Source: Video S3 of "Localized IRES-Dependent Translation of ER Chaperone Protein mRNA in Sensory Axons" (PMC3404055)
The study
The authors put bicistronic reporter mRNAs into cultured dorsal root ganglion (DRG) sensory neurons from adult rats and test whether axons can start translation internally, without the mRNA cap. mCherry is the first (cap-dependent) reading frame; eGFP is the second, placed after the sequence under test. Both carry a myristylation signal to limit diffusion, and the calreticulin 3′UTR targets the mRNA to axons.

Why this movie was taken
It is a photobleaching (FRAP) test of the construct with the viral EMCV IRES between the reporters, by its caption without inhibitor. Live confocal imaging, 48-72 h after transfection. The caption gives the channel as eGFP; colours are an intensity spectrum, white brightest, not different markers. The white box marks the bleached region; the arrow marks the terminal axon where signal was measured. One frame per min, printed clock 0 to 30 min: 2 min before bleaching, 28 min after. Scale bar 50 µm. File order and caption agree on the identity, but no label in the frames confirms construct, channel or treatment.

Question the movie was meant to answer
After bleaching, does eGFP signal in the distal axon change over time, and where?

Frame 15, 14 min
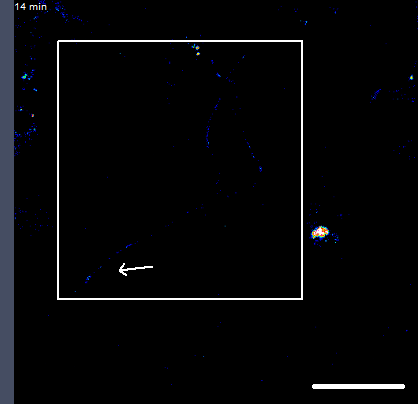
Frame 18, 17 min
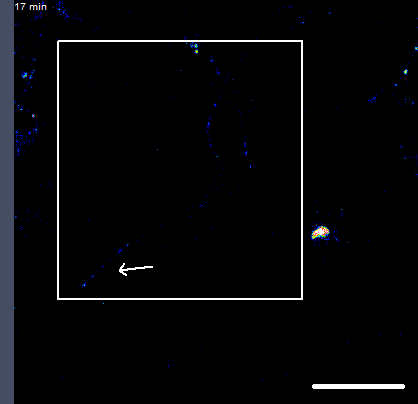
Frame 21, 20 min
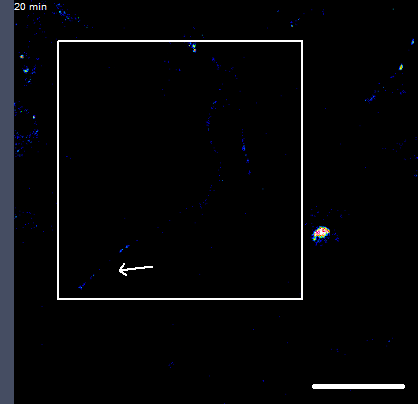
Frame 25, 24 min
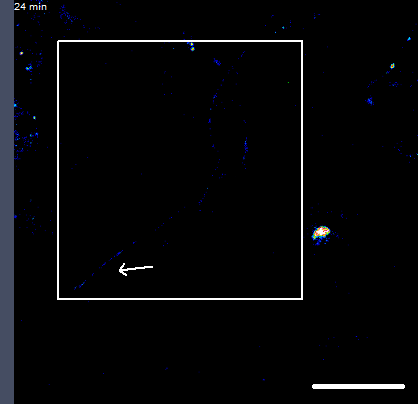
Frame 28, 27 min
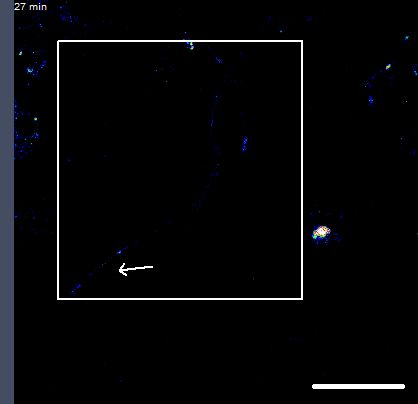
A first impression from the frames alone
The crossing process slides back as one unit: a recovered eGFP patch on its proximal arm moves away from the axon while the free end swings straight and withdraws. Seen: the recovered patch on the brighter proximal arm does not stay put. It moves roughly 9 µm (estimated from the contact sheets) toward the edge of the region, mostly between about 14 and 23 min. The bent distal part of the crossing process straightens and swings sideways over the same period, and its end then pulls back from 24 to 30 min. The crossing point also appears to slide proximally along the main shaft. Inference: the brighter arm is the proximal part of the crossing process, not of the measured axon, and the distal end probably lost adhesion, so tension first straightened the neurite and then drew it back. The earlier notes left the arm's identity open and treated withdrawal as a late event at the end only. This reading weakens the idea that signal in this arm shows delivery into the measured axon, and makes a purely optical loss of a dim end less likely.

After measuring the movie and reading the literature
A side neurite shortens, but not rigidly
In one photobleaching movie a thin nerve fibre crossing the measured axon swings straight and then shortens, but glowing patches along it and on its apparent base move by different amounts and at different times, so it does not slide back as one rigid piece.

Two decisive tests are missing: membrane or DIC continuity through the crossing, and any measure of force or adhesion. The angle fit I tried at the crossing failed. What follows is one event in one of six movies.

The first reader saw a recovered eGFP patch slide away along the brighter arm while a crossing process swung straight and withdrew, and concluded that it slides back as one unit. The movements are real; the unity is not.

The patch is still until frame 14, then travels about 8 µm proximally (-0.90±0.11 µm/min in frames 14-21). The crossing point rises about 9 µm by eye. The bright end swings about 10 µm sideways and 7 µm up in frames 12-22, then withdraws 11 µm.

The arm holds a second patch upstream. From frame 14 it hardly moves, and the moving patch runs into it: separation falls from 10.6 to 1.0 µm. A rigid fibre cannot do this. Patch-to-end distance changes little in frames 12-22 (57.5 to 55.6 µm), which at first suggests that this stretch slides together. But a feature within the crossing process hardly moves meanwhile (by eye), steps of patch and end are uncorrelated, and the distance then falls to 43.9 µm with the patch at rest. Signal gathers near the end late on, perhaps a retraction bulb.

Neighbours move too: measured-shaft features 4.5-6.6 µm, an unbleached process 18 µm, and the measured tip about 13 µm outwards. The debris blob moves 0.5 µm, so the stage did not drift. Co-movement therefore cannot tell which neurite owns the arm. The X-shaped geometry favours the crossing process; brightness matched to the shaft argues against it. I put it at about 60%. Detachment and tension are untested.

Of five other movies none shows a clear counterpart by eye; only S1 and S4 have visible crossings, and those look stable. No treatment effect can be claimed.

Figure 4B prints stills of this movie in which the swing is visible, but I found no comment on it. The nearest paper I opened, PMC5544698, reports bulk retraction of distal sensory-neurite contents with stationary proximal contents; retraction bulbs (PMC4179426) and tension-driven shifting of axon contacts (PMC5478281) are also known. This is a new case of a known kind; only the order of events is left as new. Practically, patches move by several µm and the measured tip advances, so a fixed region could mix displacement with recovery. Signal in this arm should not be read as delivery to the measured axon without proof of continuity.

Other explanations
1) Rigid slide as one unit (first reader): about 3%. For: near-constant patch-end distance in frames 12-22. Against: nearly still upstream patch, near-still mid-process feature, later shortening with the patch at rest.
2) Cargo or membrane clusters moving within the arm, unrelated to the end's withdrawal: about 25%. For: two patches meeting, uncorrelated steps (r=0.02), shaft features also moving. Against: arm angle and crossing point change at the same time.
3) Left arm joins the measured axon as a branch or is its parent: about 25-30%, overlapping with others. For: matched brightness, co-timed shaft movement. Against: visual X geometry.
4) Shared pull by cells or the neurite layer: about 20%, compatible with the best reading. For: the unbleached process and dots move. Against: directions differ, and the measured tip goes the other way.
5) Stage drift, focus or display threshold: under 5% for the displacement; blob fixed. Threshold loss could exaggerate the end's withdrawal.
6) Bleach damage: about 10%. No unbleached sham; unbleached processes also move.

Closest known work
Nearest: PMC5544698 (opened), chick sensory neurites. After nocodazole, growth cones retract about -27 µm/h; docked mitochondria in the distal 75 µm retract in bulk and those beyond 100 µm are stationary; 9 of 39 untreated sequences also retract. Same: proximal movement of distal markers with a nearly still upstream marker. Differs: drug, marker; here a crossing, a swing and faster movement (54 µm/h for the patch). Left as new: only the order of events in one crossing neurite.
PMC4179426 (opened): cannabinoid-driven growth-cone retraction by about 62 µm in 10-20 min with a retraction bulb. Same: rapid shortening, bright end. Differs: agonist, hippocampal neurons.
PMC5478281 (opened): axon contacts shift under tension and adhesion; explant contraction or loss of attachment pulls the network. Differs: shaft zippers, not a retracting free end.
PMC2217550 (opened): Sema3A-induced DRG axon retraction; no matching kinematics in passages read.
PMC7550751 (search result only): force-accelerated neurite retraction.

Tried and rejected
Automatic angle fit of the four limbs at the crossing failed for lack of lit pixels, so continuity rests on visual geometry. Level correlations are high for most tracks, including the 0.5 µm wander of the fixed blob (r=0.93), so increments were used; these were uncorrelated for patch against end, weak for the shaft features (r=0.42, p=0.08; 0.48, p=0.05), and highest for the dots (r=0.64, p=0.00). Even the fixed blob gives r=0.50 (p=0.03), so these increments do not establish coupling either. First window matching used wrong scale bars and included drawn arrows; replaced by a check, weak for S2 and S6. Point tracking of the measured tip jumped; replaced by a percentile along the axis, where four early frames miss the tip. My earlier reading that patch and end slide together in frames 12-22 was weakened by the near-still mid-process feature.

